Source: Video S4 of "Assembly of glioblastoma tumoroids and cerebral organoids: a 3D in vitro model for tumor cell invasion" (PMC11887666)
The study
The authors fuse patient-derived glioblastoma tumoroids with cerebral organoids grown from human induced pluripotent stem cells, and use live imaging, staining, electron microscopy and RNA sequencing to study how tumour cells behave next to brain-like tissue.

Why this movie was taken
It is one of four time-lapse movies describing tumour cell behaviour near the border between tumoroid and cerebral organoid, in assembloids from patient SNUH-NG-65. No drug treatment is described. Tumour cells carry lentiviral GFP, shown here in white on black; cerebral organoid cells are unlabelled. Single panel, with a white circle drawn by the authors to mark the region of interest. Frames are 2D maximum projections of 50 planes at 50 µm spacing, from a confocal high-content imager. Images were acquired every 30 min for 90 h in total; the matching figure panel covers 80 h, but the exact span of this file is not stated. No clock or scale bar is visible in the frames supplied.

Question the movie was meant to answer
How do the position, shape and grouping of GFP-labelled tumour cells in and around the circled region change, if at all, over time?

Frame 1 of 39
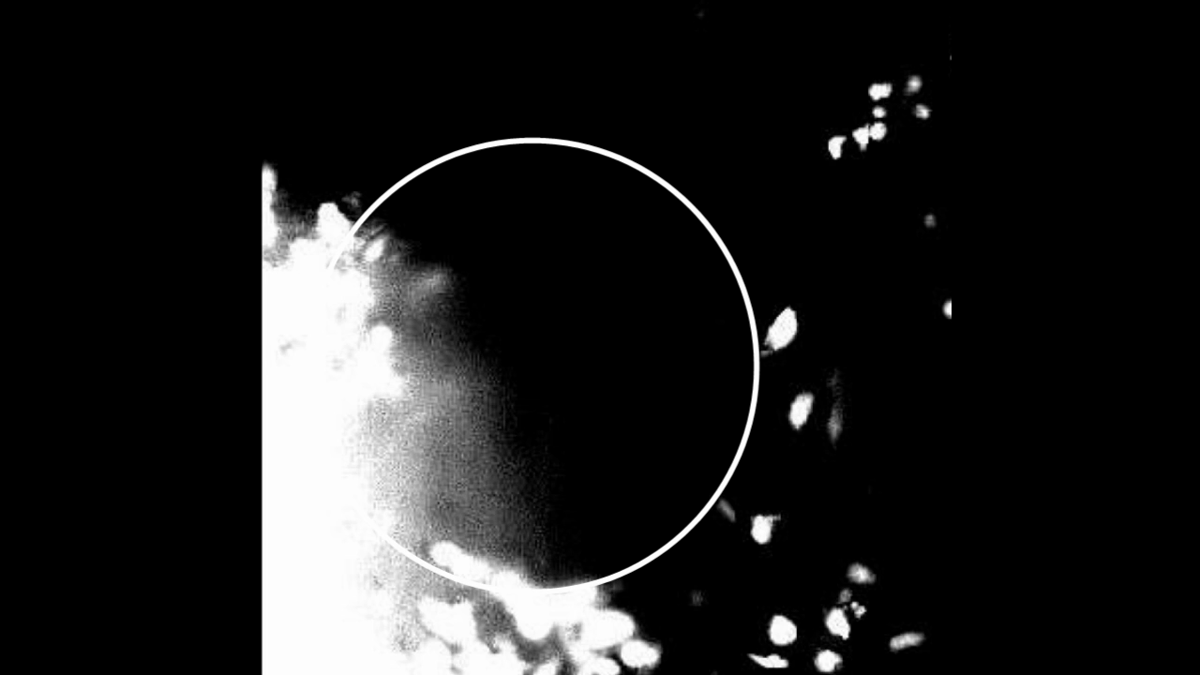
This assembloid joins two living tissues: a patient-derived glioblastoma tumoroid, whose cells carry GFP, and a cerebral organoid of stem-cell-derived neural cells, which is unlabelled. Darkness here therefore means no detectable tumour cells, and could be either organoid tissue or medium. In other work, glioblastoma cells invade brain by extending a leading process, gripping matrix and neighbouring cells, and pulling the cell body forward using actomyosin; they may travel singly, in chains or in clusters, and some link up through long tumour microtubes. The experiment asks which of these behaviours, if any, tumour cells adopt at the border.

At the start, the tumoroid is a dense mass flanking the circled region, with tumour cells packed so tightly that their GFP merges. Its margin is lobed and loosens into distinguishable cells, including a cohesive band along the region's lower edge. The circled interior is largely free of resolved tumour cells; the diffuse glow beside the mass is probably scattered or out-of-focus GFP light rather than invasion. Beyond the far side, separate tumour cells already lie away from the mass, some rounded, others elongated or tapered, suggesting motility. They probably dispersed earlier, but one frame cannot show their route, and the projection hides their depth.

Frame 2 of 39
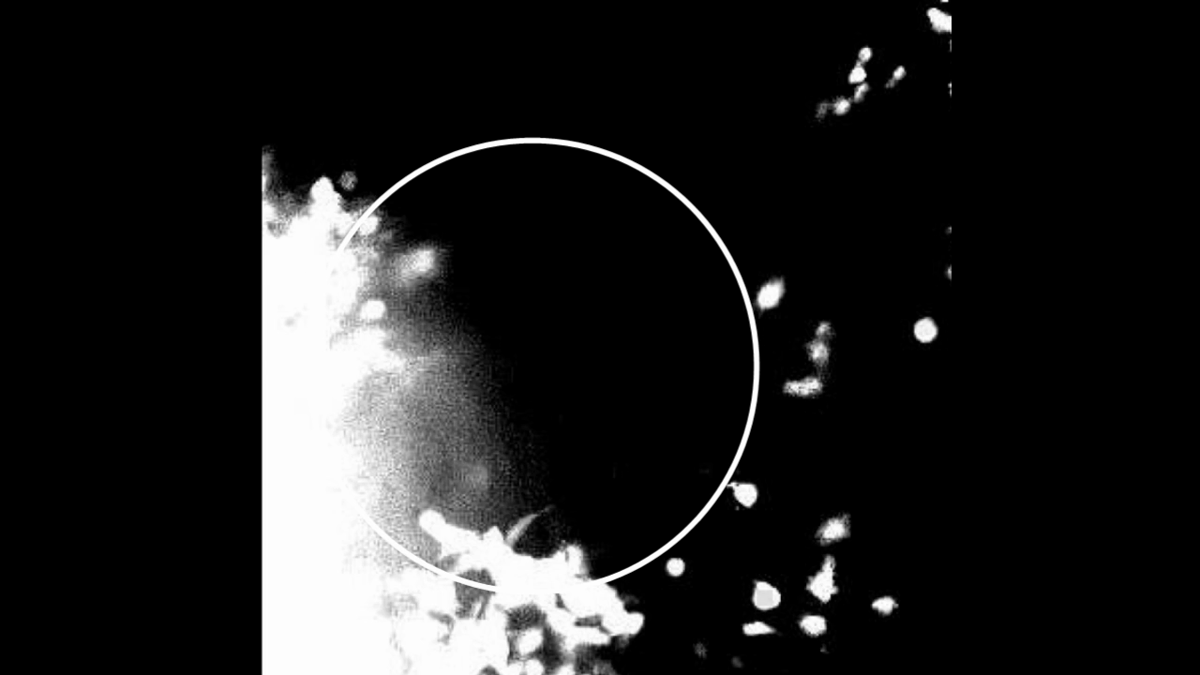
The tumour cells appear to be remodelling their shapes and protrusions, but most of the displacement here is shared. The tumoroid margin and most scattered cells shift by roughly one cell diameter in the same direction, which suggests the assembloid settled or the field drifted rather than migration in concert.

Against that shared shift, the cohesive band at the region's lower edge looks spikier, and one thin, curved process now reaches into the circled interior. The band was blurred before and is now in focus, so some of these protrusions may already have been there. The curved one is probably actin-driven and probing ahead of the cell body, with no body yet following. Beyond the far side, one tapered cell's process now points toward the region instead of away, and an oval neighbour has become elongated crosswise, consistent with repolarisation. Two round, bright cells have become conspicuous; one was only faint before, so a change in depth is as likely as rounding up, and the other lies so close to the field edge that it may have come in from outside.

A patch within the glow near the upper margin has brightened into a discrete body, so part of that glow was probably a tumour cell or small cluster.

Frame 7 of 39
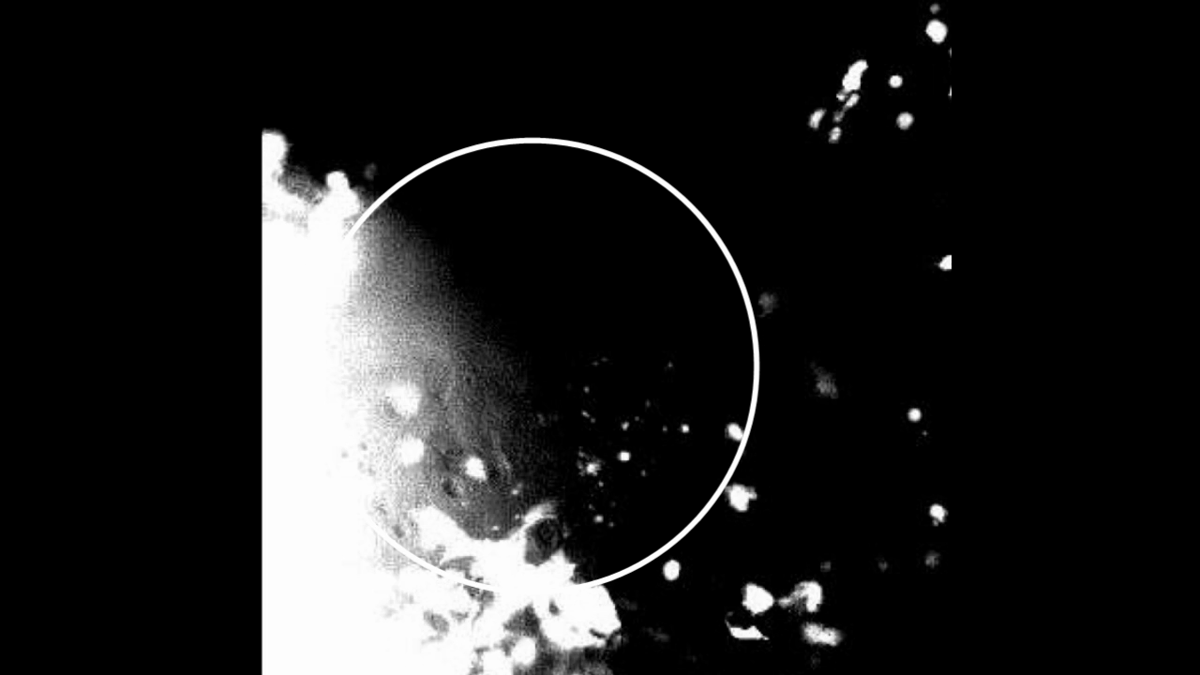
Tumour material is now appearing inside the circled region, but not as an advancing front. Three cell-sized bodies now stand out in the glow beside the mass, and about twenty much smaller GFP specks have appeared in the formerly empty interior. The specks are too small for whole cells, so they are probably fragments of dying cells, shed vesicles or cut-through protrusions. A rounded cell briefly stood on a thin stalk from the lower band and was gone as the specks spread; its break-up is a tempting source, but was not seen. The band's curved process has persisted and thickened.

On the far side, one cell put out spikes, rounded, then became lobed again almost in place, so it is probing without travelling. Its two upper neighbours dimmed to faint smudges, and two lower ones now nearly touch through a tapered process. Dimming need not mean death: a whole group of tumour cells in the far corner almost vanished for one image and then returned, so cells here do slip in and out of the imaged depth.

The upper-margin patch has disappeared as the adjoining lobes gave way to smooth glow, so a depth shift may explain both its appearance and its loss.

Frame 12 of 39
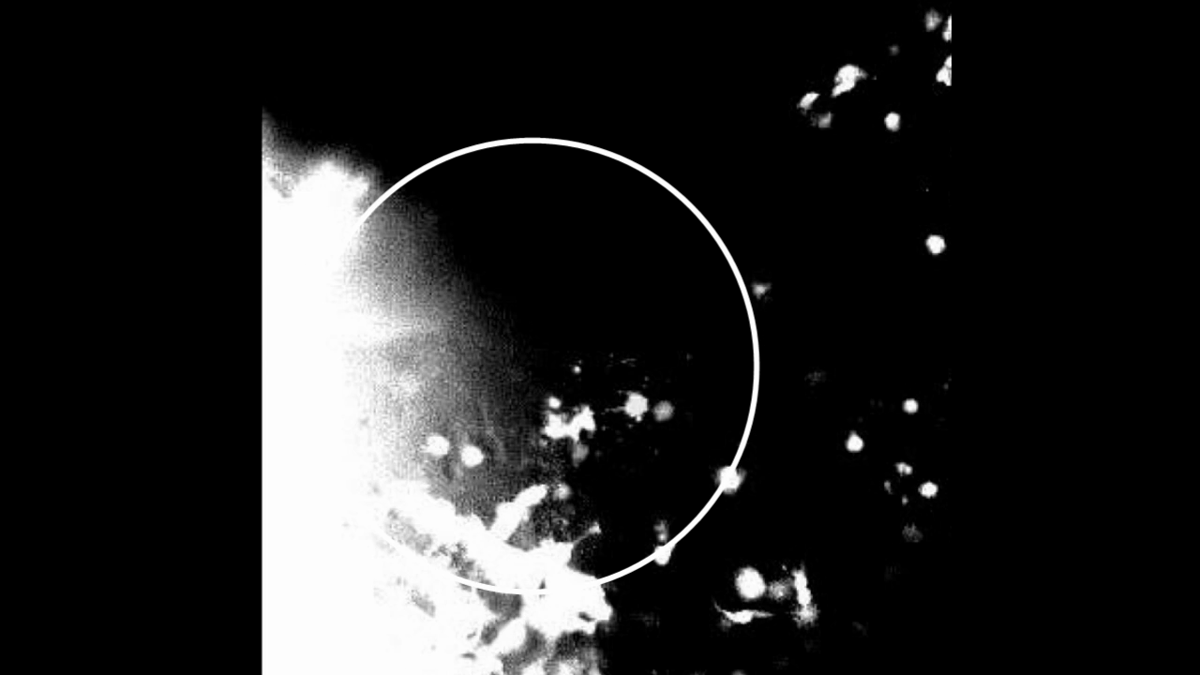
Tumour cells now occupy the lower interior of the circled region as a loose group, detached from the mass as far as this projection shows. An irregular, branched cluster appeared abruptly among the specks, then changed shape; later a bright rounded cell with a dimmer neighbour lay farther in, trailing thin threads back toward the cluster. That cell may have left the cluster and drawn out retraction fibres, or the threads may be a tumour-microtube-like link; its identity cannot be traced. The cluster was not seen crossing from the band, so it may have come from another depth, or crawled in during the gap between images.

The specks nearly disappeared as the cluster arrived, then partly returned around the new cells. A loss and recovery this quick fits pieces slipping in and out of the imaged depth better than clearance, and does not tell cell debris from protrusion tips.

The band's process straightened, thickened to cell-body width, briefly looked separate, then appeared joined again, so a cell body has probably moved into it. A second slender process now extends nearby.

Far-side cells mostly share a small drift, but one lower neighbour stretched into a thin spindle.

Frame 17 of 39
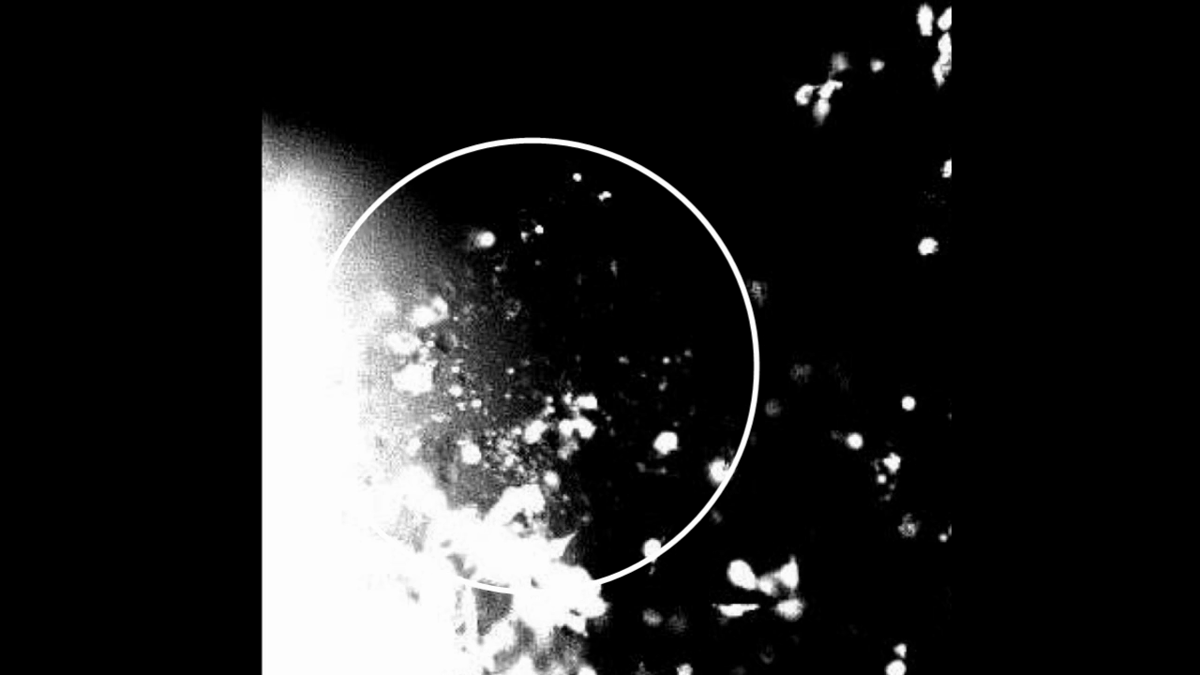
The circled region is filling with tumour material from several sites at once, and the loose group seen earlier is coming apart. The branched cluster split into separate rounded bodies, and beads far smaller than cells then multiplied around it. Tumour cells breaking into apoptotic bodies now fits locally, though no death marker confirms it. Specks and small bodies also appeared in the upper interior, without visible tracks, while the tumoroid's upper lobes blurred again. A tissue or focal shift probably exposed some of this material, so it cannot all be counted as invasion.

Along the mass, new cell-sized bodies separate from the glow. The band's thick process shortened into a broad lobed bulge, and the slender one shrank to a spike, so neither led sustained advance. Farther in, the paired cells became one visible body, through overlap or depth change, and their threads disappeared. Three lower far-side cells stay in contact as a short chain. In the far corner, tumour cells that began as separate bodies have joined end to end into a branched chain, the clearest sign so far of living cells linking up.

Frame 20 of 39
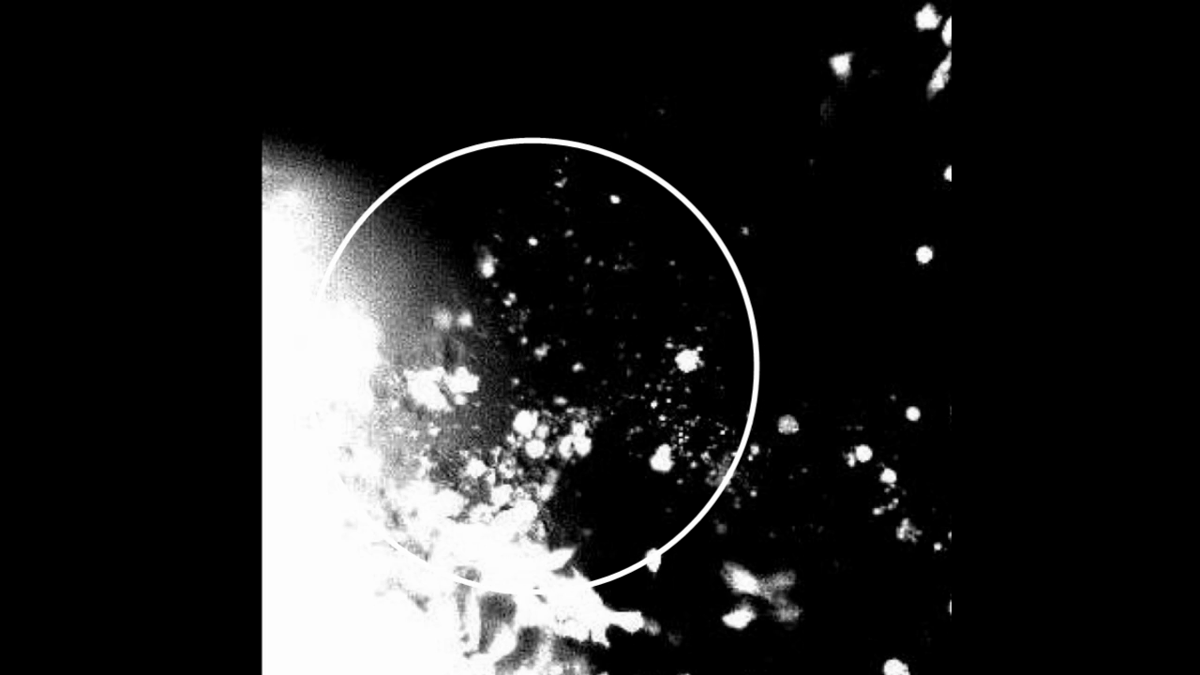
Tumour cell break-up now has better support, because one cell can be followed into it. The far-side cell that put out spikes early on had stayed near the region's far edge, edging inward by less than its own diameter; it dimmed into a halo, then gave way to a granular patch and a spray of tiny GFP beads. That sequence fits apoptotic fragmentation, although a shift in depth could hide the cell and reveal unrelated debris. Specks in the dark interior also roughly trebled, doubling in one step in its upper and lower parts alike, more than one dying cell would explain, so a depth or tissue shift probably contributed. A lobed body with beads around it appeared nearby while a round one higher up vanished; they cannot be linked as one moving cell.

The tumoroid is also loosening locally. Cell-sized bodies now fill much of the gap between the lower band and the former branched cluster, so the cluster no longer looks clearly detached. Beside the mass, separate bodies became a compact, lobed clump, suggesting adhesion or overlap rather than dispersal.

Just outside the region, the band extended a narrow process that thickened and nearly reached a dim neighbour, probably exploratory protrusion. The far-side chain did not hold: its members separated, then blurred, and the spindle shortened.

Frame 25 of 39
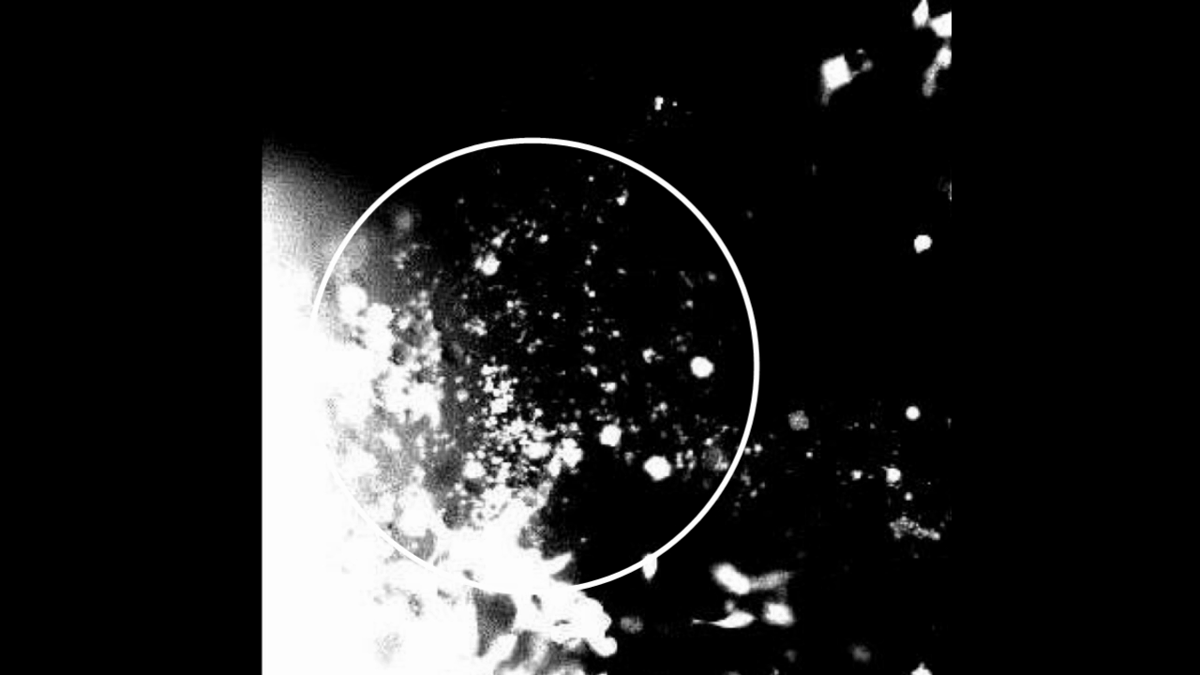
Break-up is now concentrated in the lower cluster, while tumour cells beyond it still actively change shape. The cluster first regrouped around a dark gap, then gave way within a step or two to dozens of tiny GFP beads that extend toward the upper interior. Specks farther from the mass hardly changed in number, so the new beads are local to the cluster and its surroundings; cells there breaking into apoptotic bodies probably explains much of this, though a local depth shift remains possible. At the far edge, the patch left by the cell that broke up persists as a granular, roughly cell-sized body. The dark pocket beside the cluster stays nearly empty, so the material is not spreading evenly; what bounds it is unclear.

The clump beside the mass split into a round cell and beads before more bodies crowded in, so the adhesion I suggested was short-lived at best. Two lobed bodies farther in became smooth and round, showing that irregular shape alone did not predict break-up.

The band's narrow process retracted into blunt lobes. Beyond the region, one upper cell stretched into a spindle, then broadened, and a lower cell extended a fine process toward the band, consistent with live cytoskeletal probing. A bright rounded far-side cell vanished, leaving only small specks.

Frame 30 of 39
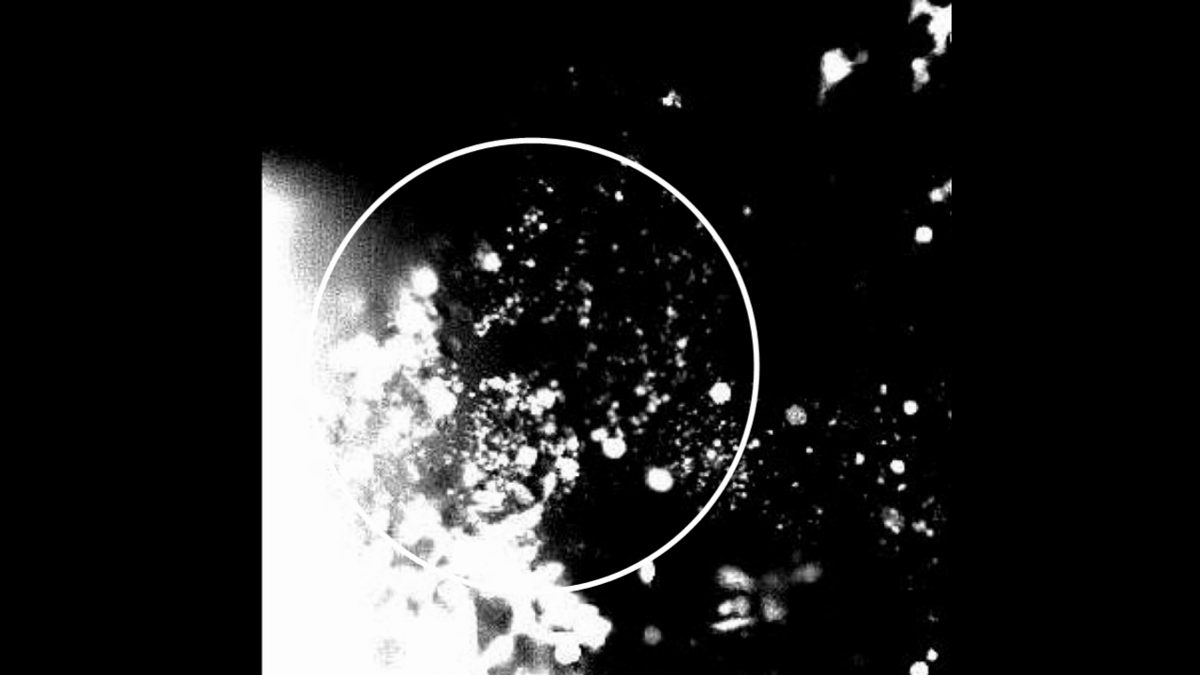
Break-up continues, but intact tumour cells remain within and beside the debris. At the region's far edge, the granular patch is now surrounded by a wider spray of GFP beads. The GFP signal there has risen by about half, so apoptotic bodies dispersing from one cell cannot be the whole story; more fragments must have arrived or come into view. The lower cluster is now a rounded mix of beads and cell-sized bodies, so fragmentation has not consumed it. A slender curved process from the band runs along its flank, lining the dark pocket; a live tumour cell there may form part of the boundary I could not explain.

Cell-sized bodies have piled up along the mass's upper margin, ending in one round cell. They were not tracked in, so local loosening, a depth change and movement between images all remain possible. Of the smooth round bodies inside, two shifted by about half a diameter or less toward the lower edge, but the third moved more than its own diameter outward, while cells just beyond the region moved slightly the other way. Shared drift cannot explain that one; migration of a rounded cell or a local push could.

The upper far-corner cell has kept a fine thread to a small dim neighbour through several images, as a tumour microtube might, and cells beyond it form a linked strand. Lower down, one process lengthened before its group blurred into separate bodies, so contact there remains transient.

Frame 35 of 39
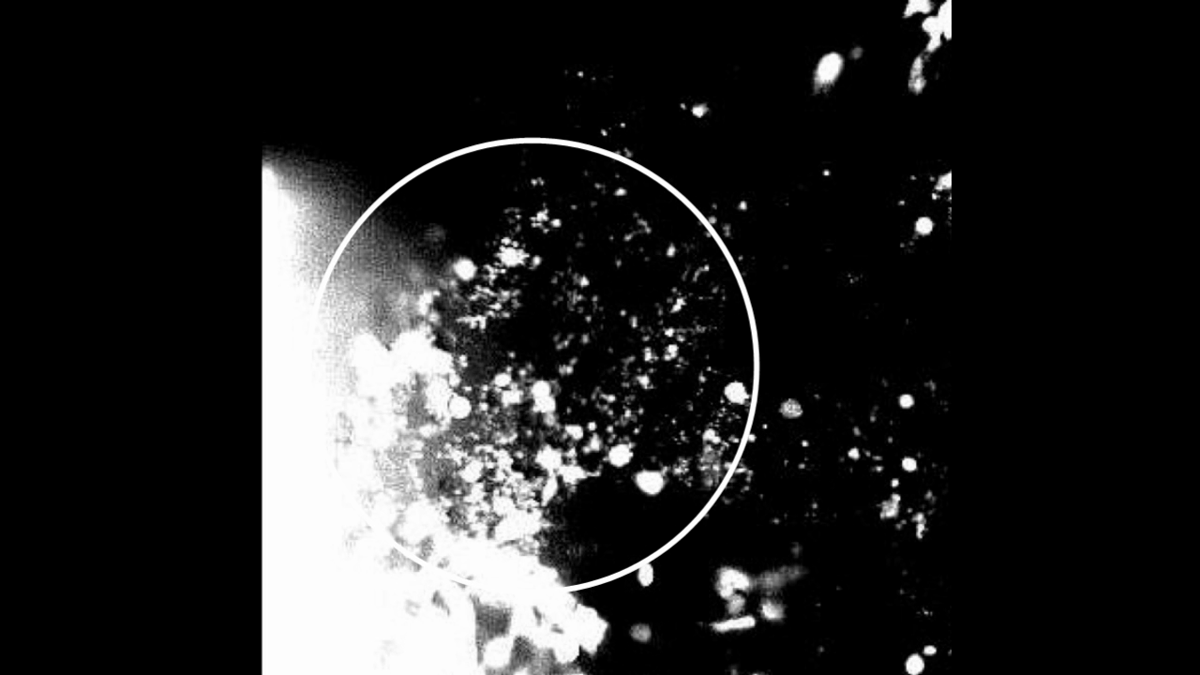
Tumour cell debris now spreads across the far side as well as the interior, while some intact cells still reshape. Beads beyond the region's far edge roughly doubled in one step, around a far-side body that was already granular. Their number then halved for one image, so part of what is seen depends on depth. In the upper interior, a compact body with a granular halo became irregular and is now a coarse granular cluster, with beads gathered beside it. This fits another cell breaking into apoptotic bodies, though a shift in depth could also expose existing debris.

The lower cluster joined into a branched mass along its outer edge, then loosened into cell-sized bodies and beads reaching toward the smooth cells. The larger smooth cell grew a point, then broadened and rounded again nearly in place, so it probably remains alive. The rounded cell that had been moving outward continued, and now lies just inside the far edge.

The band's curved process shrank to a short tapered remnant, yet the dark pocket stayed empty, so that process was not what bounded it, as I had suggested. The upper-margin pile receded into glow, favouring a depth or tissue shift over invasion. Beyond the region, the upper cell lost its tapered process and became oval, probably by retraction, but the linked strand beyond it persists.

